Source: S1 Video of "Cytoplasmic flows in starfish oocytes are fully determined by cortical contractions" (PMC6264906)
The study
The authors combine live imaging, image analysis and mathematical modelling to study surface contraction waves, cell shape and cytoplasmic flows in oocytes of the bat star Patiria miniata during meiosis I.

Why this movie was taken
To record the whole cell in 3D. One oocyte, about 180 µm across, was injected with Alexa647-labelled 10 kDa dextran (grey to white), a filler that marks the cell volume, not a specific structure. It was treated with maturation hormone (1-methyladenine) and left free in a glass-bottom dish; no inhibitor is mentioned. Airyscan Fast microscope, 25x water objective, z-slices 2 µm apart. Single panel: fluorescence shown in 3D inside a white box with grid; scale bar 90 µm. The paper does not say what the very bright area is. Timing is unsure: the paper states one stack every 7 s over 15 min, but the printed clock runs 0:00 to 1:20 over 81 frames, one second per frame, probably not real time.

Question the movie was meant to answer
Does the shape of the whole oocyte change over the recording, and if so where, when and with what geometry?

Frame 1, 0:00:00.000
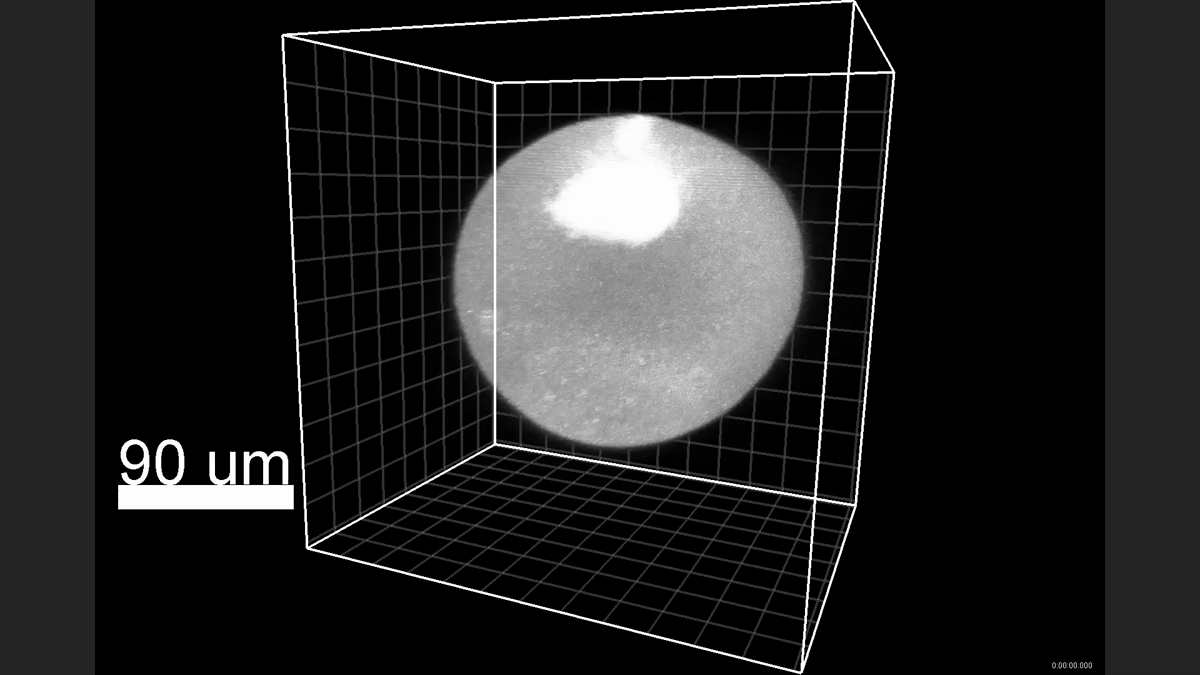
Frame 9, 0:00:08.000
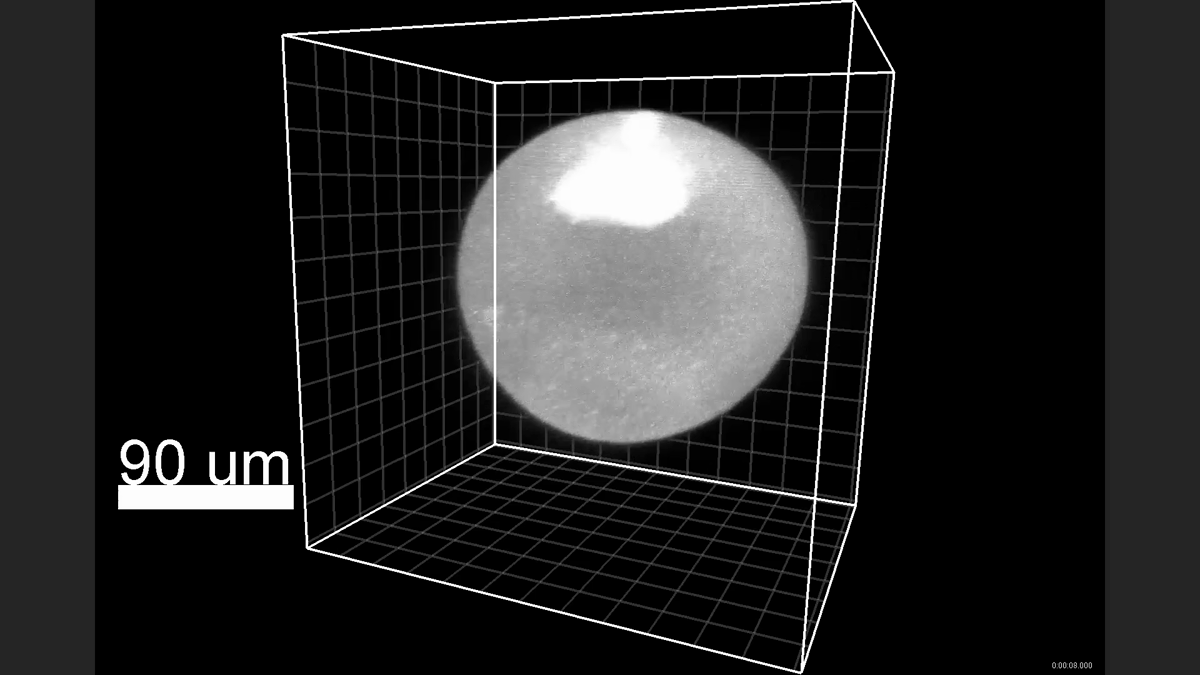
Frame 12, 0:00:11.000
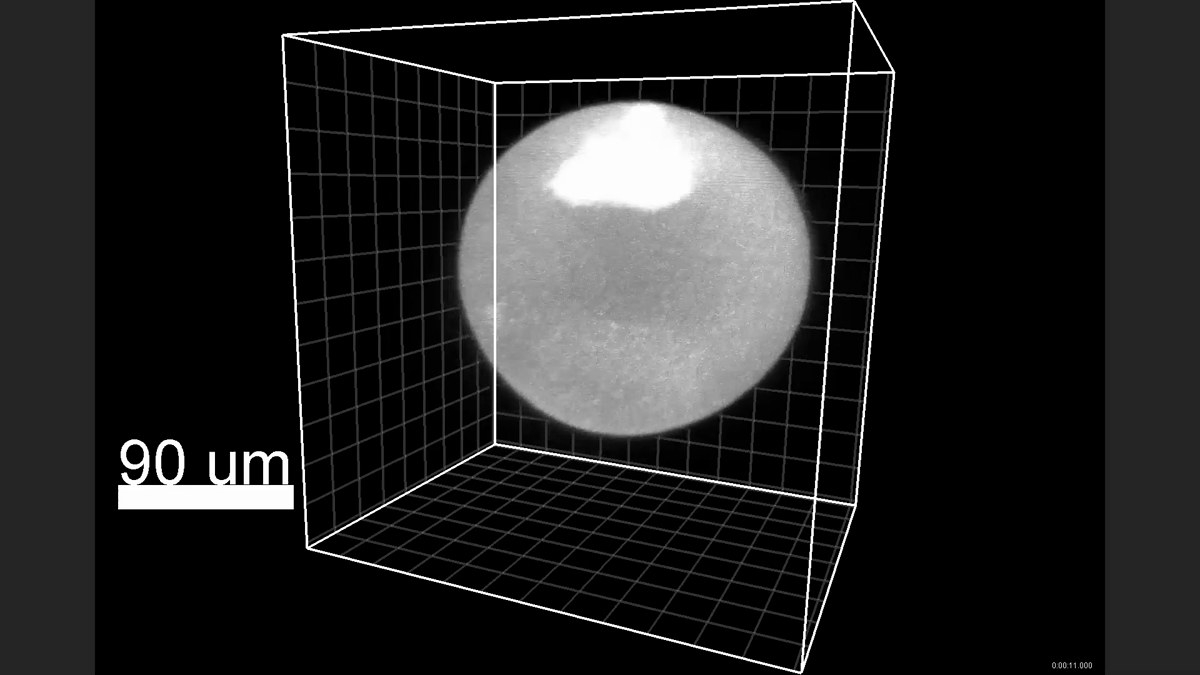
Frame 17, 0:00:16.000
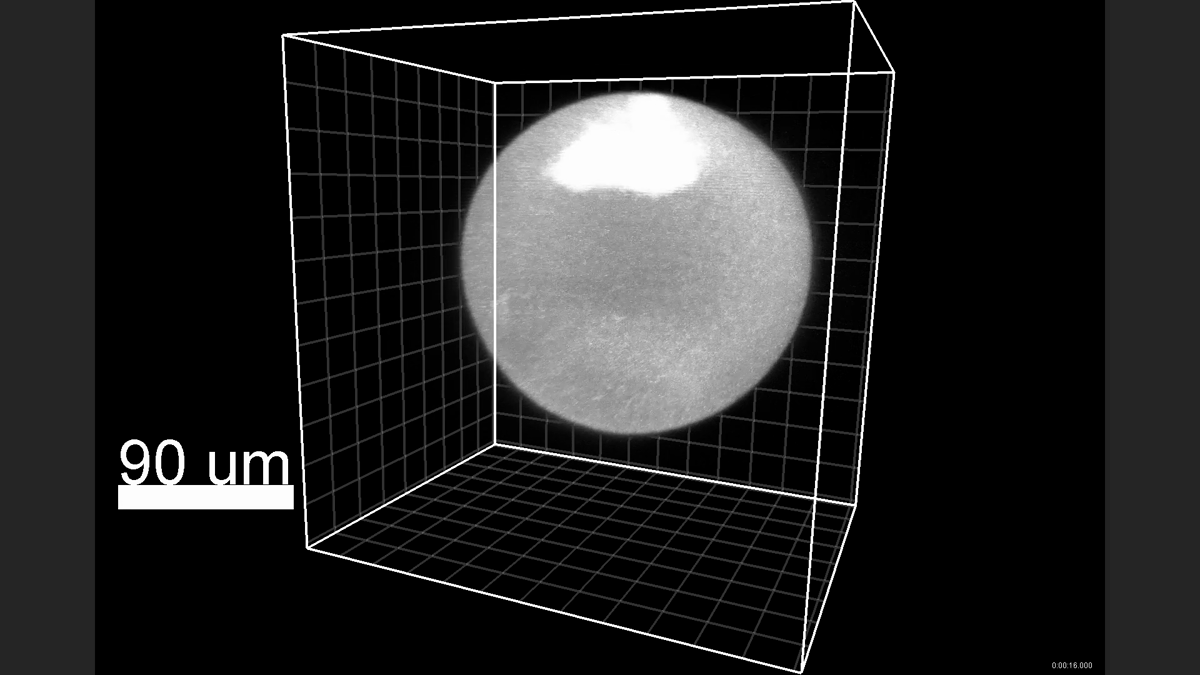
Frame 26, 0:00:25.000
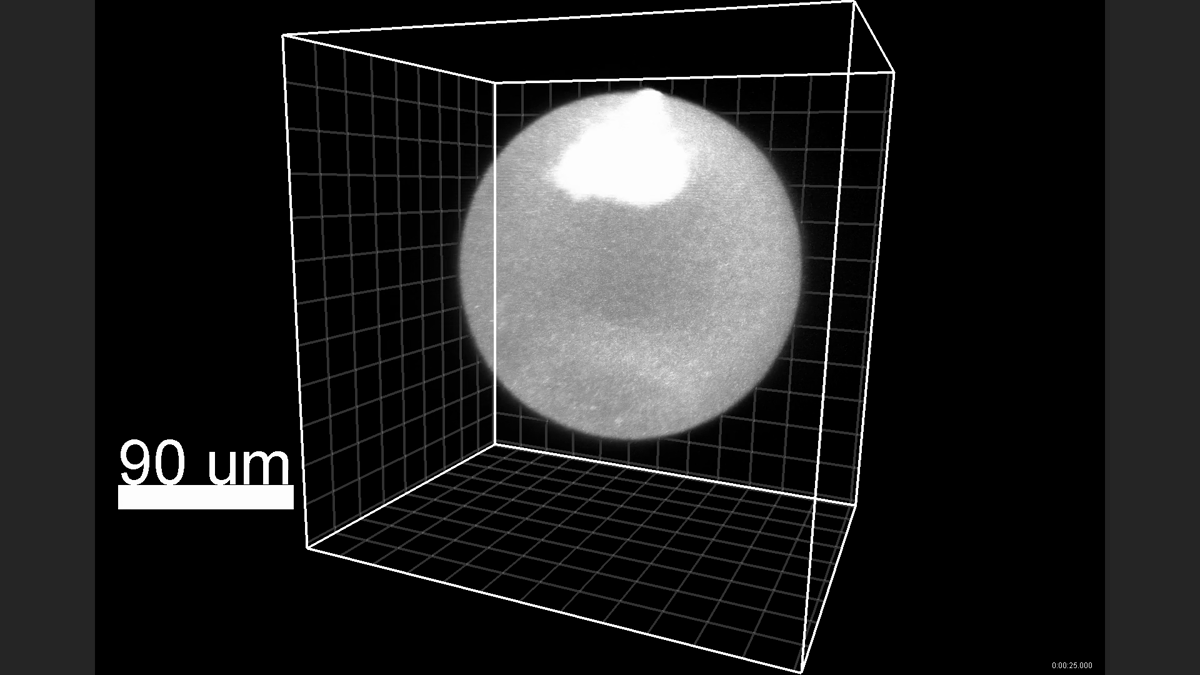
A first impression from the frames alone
The cell loses its uneven, faceted outline during the contraction cycle and then regains it in the same place. Seen: in frames 1-10 one side has a straight shoulder near the pole and a straight lower flank, meeting at a blunt corner. The outline is smooth and nearly round at frames 16-25 and a smooth flattened ellipse at 34-44. From about frame 55 to 81 the same shoulder and flank are straight again, and the pole-side shoulder is even straighter. Inference: relaxation does not return the cell to a featureless sphere but to a specific earlier shape. A lasting stiffness or tension pattern in the cortex could store this shape, or an external mould such as the vitelline layer, jelly or a local contact could impose it. Uniform high tension would hide either one for a time. The earlier notes mention the shoulder; the whole-outline match between start and end is the stronger clue.

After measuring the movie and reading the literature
Oocyte outline returns to polar shape after wave
In one starfish egg cell a slightly angular outline became nearly round as a contraction wave passed and then came back almost the same, but most of that outline is symmetric about the pole-to-pole axis, so the known cycle of polar flattening may explain it without any stored individual shape.

What could not be tested comes first. There is no 3D curvature map, no measured tension, and no cell turned or stripped of its coat. My attempt to ask whether the pattern stays with the cell or the dish was inconclusive: contour and surface texture appear to turn by a few degrees in opposite senses, best explained by a sideways shift of the centre. The cause is therefore open.

The return itself is real in this one cell. The triangular component of the outline falls from 1.5% of the radius to about 0.15% near frames 25-33 and comes back to about 1.3% with nearly the same direction. The finer outline at the end matches the start with r = 0.97, against about 0.5 and 0 at the two roundest stages. Recovery is well under way by frame 40.

The shape is not chiefly one-sided. About 70-90% of it is mirror-symmetric about the animal-vegetal axis: a flattened animal end with corners on both sides. The one-sided tilt present at the start is mostly lost.

Other cells put this in context. The pole-aligned component is clearly present before the wave in 3 of 4 untreated cells, weakened or reversed during it in 4 of 4, and present afterwards in 4 of 4. In S3 it was almost absent beforehand, so there it was made, not recovered. A repeated polar pattern can give this end point without memory; that the pattern is one of tension is inference. Against this account, S11 has only about half its fine shape in the symmetric part before the wave, and the match in S1 is tighter than needed.

A one-pixel off-axis remainder also matches in S1. It is clearly repeated in 0 of 3 other untreated cells: S6 does not show it, S11 cannot be separated from a static imaging pattern, and S3 depends on the pole angle. The blebbistatin cell keeps its off-axis facets throughout, compatible with myosin contraction being what erases facets, but it cannot tell cortex from coat.

The paper already shows axial diameter going minimum, maximum, minimum, prints this cell's angular first contour, and notes in the S2 Fig legend that it was more curved beforehand; that figure was not available. PMC3832532 reports collapse, sphere and collapse along the same axis. What remains new is only the before-after match of one cell's individual outline.

Verdict: a real return, mostly a known polar shape cycle; individual memory or a mould is possible but weak.

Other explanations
1. Shape stored in this cell's cortex (about 12%). For: off-axis match in S1 (0.82-0.96, about 1 px). Against: the mode-2 tilt is mostly lost (1.93 to 0.36%); S3 gains a shape it lacked; in S6 the off-axis part gives r -0.32 to +0.41 depending on the pole angle.

2. External mould: jelly, vitelline layer or contact (about 15%). For: jelly removal halves effective tension and enlarges deformation (PMC5636809); the blebbistatin cell keeps off-axis facets throughout (r 0.97-1.00). Against: the same S3 result, and S11 lacks this shape in its first frames (-0.04). Coat state of the S1 cell is not given and coats are not visible. S9 undergoes little wave and its pole angle was judged by eye.

The cell-fixed versus dish-fixed test failed to decide: to match the start, the end contour must turn +3 to +3.5° but the surface texture -4 to -6°, that is, in opposite senses. The polar body (top) and the specks (bottom) also shift in opposite angular senses while the centroid moves about 11 px left, which fits a shift of the centroid, not a rotation. It supports neither rival.

3. Projection, threshold or static optics (about 8%). Against: three thresholds agree and the pattern goes and returns in one fixed view. For: only one oblique projection could be measured. In S11 modes 5-8 stay constant even at the peak (0.97), which looks static, so its off-axis match (0.83-0.96) is discounted.

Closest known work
Nearest: PMC3832532 (opened, passages): starfish oocyte collapses along the AV axis, is spherical when the polar-body bulge starts, collapses again 4 min later, then rounds up; the first collapse was seen in three other oocytes too. Same alternation. Left as new: the individual outline compared before and after.
PMC6264906 (source, opened): same cell and same flattened-elongated-flattened sequence; no start-end outline match or off-axis analysis in the parts seen.
PMC5636809 (opened, passages): travelling actomyosin band; jelly removal lowers effective tension and enlarges deformation. Mechanism and coat constraint; nothing on regaining a previous shape in the passages read.
PMC4690382 (not opened): vitelline confinement in first embryonic divisions of other species.
Eight searches gave no paper on an oocyte regaining an irregular outline after a contraction wave; non-open papers could not be reached.

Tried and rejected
- First segmentation run printed nothing; rewritten.
- S9 threshold contour leaked; replaced by radial edge tracking.
- S2 contour rejected for shadow.
- Rotation test: I first read contour and texture as turning together; the signs are opposite, so that claim is withdrawn.
- S11 off-axis match discounted as a likely static pattern.
- "All facets on one side" rejected.
- A general individual shape memory is not supported: full-outline r only 0.52 in S6 and 0.44 in S3. S6 ends before its shape settles, so it is weak evidence either way.
- S9 used only as a persistence control.

